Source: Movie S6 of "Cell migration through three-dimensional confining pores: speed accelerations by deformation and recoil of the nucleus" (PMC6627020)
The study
The authors film human HT1080 fibrosarcoma cells migrating in 3D collagen and in microdevices, and measure nuclear stiffness, shape and speed under conditions expected to alter the mechanics of the nucleus.

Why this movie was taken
It compares cells pre-treated for 24 h with DMSO (control, top row) or trichostatin A (TSA, a histone deacetylase inhibitor used to decondense chromatin) at 100 ng/ml (middle row) or 500 ng/ml (bottom row). The cells carry the Fucci cell-cycle indicator; only G1-phase nuclei (Fucci-red, Cdt1-Kusabira-Orange2, shown in grey) were chosen. They are in 1.7 mg/ml collagen with GM6001, a matrix metalloproteinase inhibitor that blocks collagen degradation. Columns: original fluorescence (left), thresholded segmentation (middle), outline (right). Cell bodies and collagen are not shown. The printed clock runs from 0 to 24 min over 7 frames, about 4 min apart. No scale bar is visible in the frames seen.

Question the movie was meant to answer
Does TSA pre-treatment affect the size, shape changes or movement of the nucleus during migration in confining collagen, and does this depend on dose?

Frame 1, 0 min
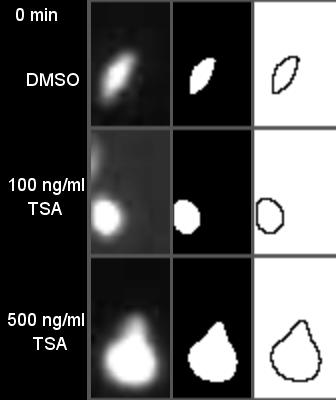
HT1080 cells crawling through collagen must take the nucleus, their largest and stiffest organelle, through gaps between fibres. Actomyosin contraction and linkages from the cytoskeleton to the nuclear envelope generally move it, while the lamina and packed chromatin resist deformation. With GM6001 blocking matrix metalloproteinases, the cells can no longer widen pores by cutting collagen, so the nucleus has to fit the pores that exist. TSA blocks histone deacetylases, so acetylation rises and chromatin loosens. In breast cells this softened nuclei in some lines but not all, and nuclear volume rose on flat substrates yet fell inside 3D collagen [PMC7272586], so neither softening nor swelling can be assumed here. The experiment asks whether TSA changes how the nucleus deforms and advances. Choosing nuclei with Cdt1-based G1 signal limits size differences due to DNA replication.

At the start, the control nucleus is a slim, tapered spindle, as expected if fibres or cytoskeletal tension compress it sideways. The 100 ng/ml nucleus is nearly round, suggesting little directional squeezing in this plane, though the crop edge clips it. The 500 ng/ml nucleus is much larger, about three and a half times the control's outlined area, and pear-shaped; its narrow end is probably a lobe entering a pore, or one left behind. Its size fits chromatin decondensation, but cell-to-cell variation, altered ploidy or bright, blurred signal could contribute, and each dose is represented by one nucleus. Movement cannot yet be judged.

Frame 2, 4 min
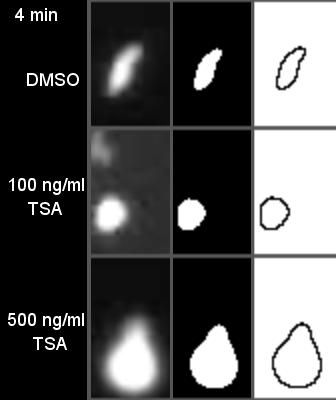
The control nucleus is being carried along its long axis and reshaped as it goes. It advances by roughly a fifth of its length, lengthens slightly, and its leading end narrows and bends, with a shallow indentation along one flank. That would fit a front being drawn into a tight gap or pressed against a fibre, probably by actomyosin pulling from ahead or pushing from behind, though the collagen is not visible.

The 100 ng/ml nucleus shifts less and stays almost round. It now lies clear of the crop edge, so its roundness is not just clipping; it seems to be moving without much squeezing in this plane.

The 500 ng/ml nucleus stays large, and its broad end advances slightly more than its narrow end retreats from its old position. If this continues, the narrow end is a trailing lobe rather than one entering a pore. One interval cannot establish a dose effect on speed.

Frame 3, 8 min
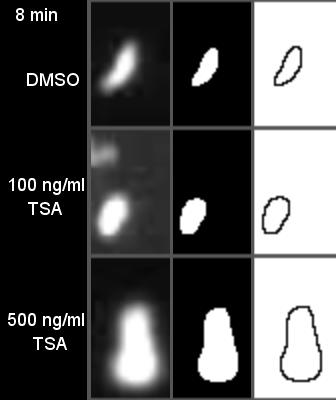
The 500 ng/ml nucleus pushes its narrow end forward while its broad end follows. The narrow tip advances by about a quarter of the nucleus's previous length and becomes a blunt, wider lobe; the rear moves up less and one broad flank draws in. The earlier suggestion that the narrow end trails now looks wrong: it is the leading lobe. With outlined area roughly unchanged, nuclear contents are probably flowing from rear to front, as when actomyosin forces a compliant nucleus into a gap. Loosened chromatin could ease this, but the collagen is unseen.

The 100 ng/ml nucleus stretches from nearly round into a tilted oval with little net displacement, so it too deforms, perhaps as squeezing begins.

The control nucleus stalls: its centre moves by less than a twentieth of its length and its tip stays put, while the pinched front refills and the rear draws out into a dim tail, partly missed by thresholding. Reshaping without progress fits a nucleus held at a local constriction, although a pause in pulling is possible. Shape changes therefore occur with and without TSA.

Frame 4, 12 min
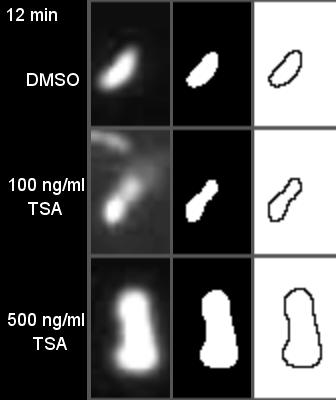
The 100 ng/ml nucleus is now being squeezed forward: its oval narrows to an hourglass, the front advancing by about half its previous length and the rear by about a third. A dimmer front lobe is joined by a waist to a brighter rear lobe, as expected if actomyosin drives the nucleus through a gap. The faint Cdt1 haze ahead could be out-of-focus nucleus or reporter leaking through a ruptured envelope. Its smaller outline partly reflects signal falling below threshold, so it does not prove volume loss.

The 500 ng/ml nucleus advances by about a quarter of its length. Its front lobe swells while an indentation on one flank deepens at nearly the same place, supporting forward flow past a fixed obstacle.

The control nucleus straightens, its tail refills and its front slips back slightly. This weakens my earlier reading of passage through a constriction; elastic recoil or a brief loss of pulling force is possible.

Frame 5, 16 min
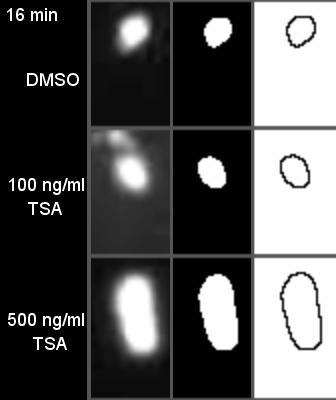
The control and 100 ng/ml nuclei now look as if they are springing free after being squeezed, while the 500 ng/ml nucleus keeps pushing through without a sudden release. The control makes the largest jump, about one previous length, and shortens from a slim rod to a nearly round body. Actomyosin force probably built up during the earlier stall, then the lamina and chromatin recoiled elastically once resistance fell. This revives the constriction reading I had weakened.

The 100 ng/ml nucleus advances by somewhat over half its hourglass length, loses its waist and becomes a bright, turned oval. The haze that lay ahead of its front has gone and the front signal has recovered, favouring out-of-focus nucleus over reporter leakage, although a brief rupture remains possible. A separate dim body, which has been drifting in from the crop edge since the start, now touches the front of the nucleus; it is probably a neighbouring cell.

The 500 ng/ml nucleus advances by only about a fifth of its length, continuing a gradual quickening over the last three intervals. Its flank indentation disappears and the front becomes the broad end, as if most contents have passed the obstacle, yet it stays more than twice as long as wide. Rapid rounding is therefore seen in the control and at the low dose but not in this high-dose nucleus, which may be softer, too large for its space, or still confined.

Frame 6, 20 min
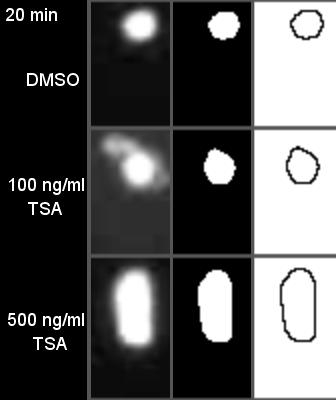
The nuclei have slowed, and the control and 100 ng/ml nuclei are settling into rounder shapes after their jumps, probably because resistance has dropped and the lamina and chromatin are relaxing elastically. The control nucleus becomes almost circular and drifts about a third of its diameter, far less than its previous jump.

The 100 ng/ml nucleus also rounds up, shifting by about a quarter of its length, partly sideways. Its outline grows by about a fifth, which could reflect turning, flattening or better focus as well as swelling. The dim body that reached it at 16 min now overlaps its front as an arm, and the small point on the outline lies where the two meet, so it is probably not a nuclear protrusion. This body entered from the crop edge separately from the nucleus, favouring a neighbouring cell over leaked reporter. A fainter patch on the nucleus's other side is harder to place: an out-of-focus lobe or cytoplasmic reporter made visible by this row's brighter display could produce it.

The 500 ng/ml nucleus stays elongated; its rear advances about twice as far as its front and swings into line, shortening it slightly. It remains confined, or relaxes more slowly, but one nucleus cannot separate these.

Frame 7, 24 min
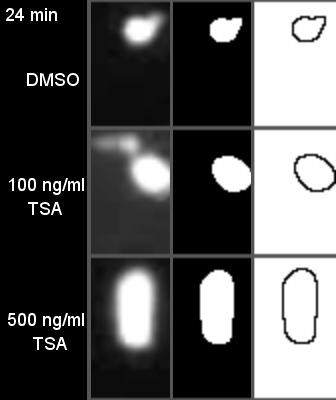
The control and 500 ng/ml nuclei make no forward progress over this interval, while the 100 ng/ml nucleus turns sideways. The control nucleus draws out a short, pointed beak to one side of its front while its round body slips back slightly. Actomyosin is probably pulling a small lobe into a new narrow gap, so the calm I read at 20 min was only a pause between squeezes.

The 100 ng/ml nucleus moves sideways by at least a third of its length, its largest shift since the 16 min jump, into the region of the faint patch, which may therefore have been an out-of-focus part of it. It becomes a brighter, tilted oval with an outline at least a quarter larger, now clipped by the crop edge, so both the shift and the size are underestimates. Turning, flattening or coming into focus could enlarge the outline without swelling. The dim body stays behind as a knob with a tail while the nucleus moves away, which supports a neighbouring cell.

The 500 ng/ml nucleus barely moves or changes shape and stays large and elongated, consistent with continued confinement. These examples show strong deformation with and without TSA, but one nucleus per dose cannot establish a dose effect on size or speed.

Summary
An HT1080 cell moving through collagen it cannot degrade has to force its nucleus through existing gaps, generally by actomyosin force working against the stiffness of the lamina and chromatin. The control nucleus bends and tapers with little net progress from 0 to 12 min, jumps about one length by 16 min, rounds up by 20 min and draws out a beak at 24 min. The 100 ng/ml nucleus starts nearly round, becomes oval at 8 min and hourglass-shaped at 12 min, then jumps forward and rounds up by 20 min; at 24 min it has moved sideways to the crop edge with a larger outline. The 500 ng/ml nucleus is the largest throughout. It slips back slightly by 4 min, then its narrow front lobe fills while one flank is indented at 8–12 min; it moves forward in steadily growing steps to 16 min, becomes a smooth, elongated body and stalls at 24 min. This looks like squeezing, release and elastic recovery in the control and at low dose, and squeezing without rounding at high dose, although the pores and the forces are inferred.

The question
The movie answers this partly. The 500 ng/ml nucleus has three to four times the control's outlined area in every frame, while median outlined areas of six untreated G1 nuclei filmed in the same study differ only about 1.6-fold; this fits decondensation at high dose, though ploidy and blur could add to it. The 100 ng/ml nucleus is about 1.3 times the control's area at 0 min (clipped), equal at 12 min and about 1.7 times at 24 min (clipped), so a graded effect on size is not clear. If the rows share a scale, net displacement from 0 to 24 min is broadly similar, so TSA does not visibly block movement. The largest 4 min step does fall with dose, to about three quarters of the control's at 100 ng/ml and half at 500 ng/ml. Shape change between frames, after allowing for rotation, averages 19%, 26% and 14% non-overlap for control, low and high dose, so the high-dose nucleus reshapes least but the order is not graded. With one nucleus per condition and unseen pores, the movie suggests but cannot establish that high-dose TSA dampens jumps and reshaping.

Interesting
First, the control stalls, then jumps and rounds up between 12 and 20 min, suggesting stored force released past a constriction. Several untreated G1 nuclei in the same study also make 4 min steps of about one length. I am moderately confident. Imaging collagen and myosin every few seconds, with and without a ROCK inhibitor, would test it.

Second, the 500 ng/ml nucleus shifts its bulk from rear to front (4–20 min) with little loss of outlined area or total signal, and never rounds up. Its contents may flow past a fixed obstacle. I am fairly confident of the shape change, less so of flow. Tracking labelled chromatin loci in 3D would separate flow from rotation.

Third, the dim object in the 100 ng/ml row is already present at 0 min, stays separate from the nucleus through 12 min and only touches it from 16 min, so I favour a neighbouring cell over leaked reporter. The separate faint haze ahead of the hourglass at 12 min could still be a rupture or an out-of-focus lobe; confidence is low. A membrane label, an NLS reporter and cGAS would distinguish these.

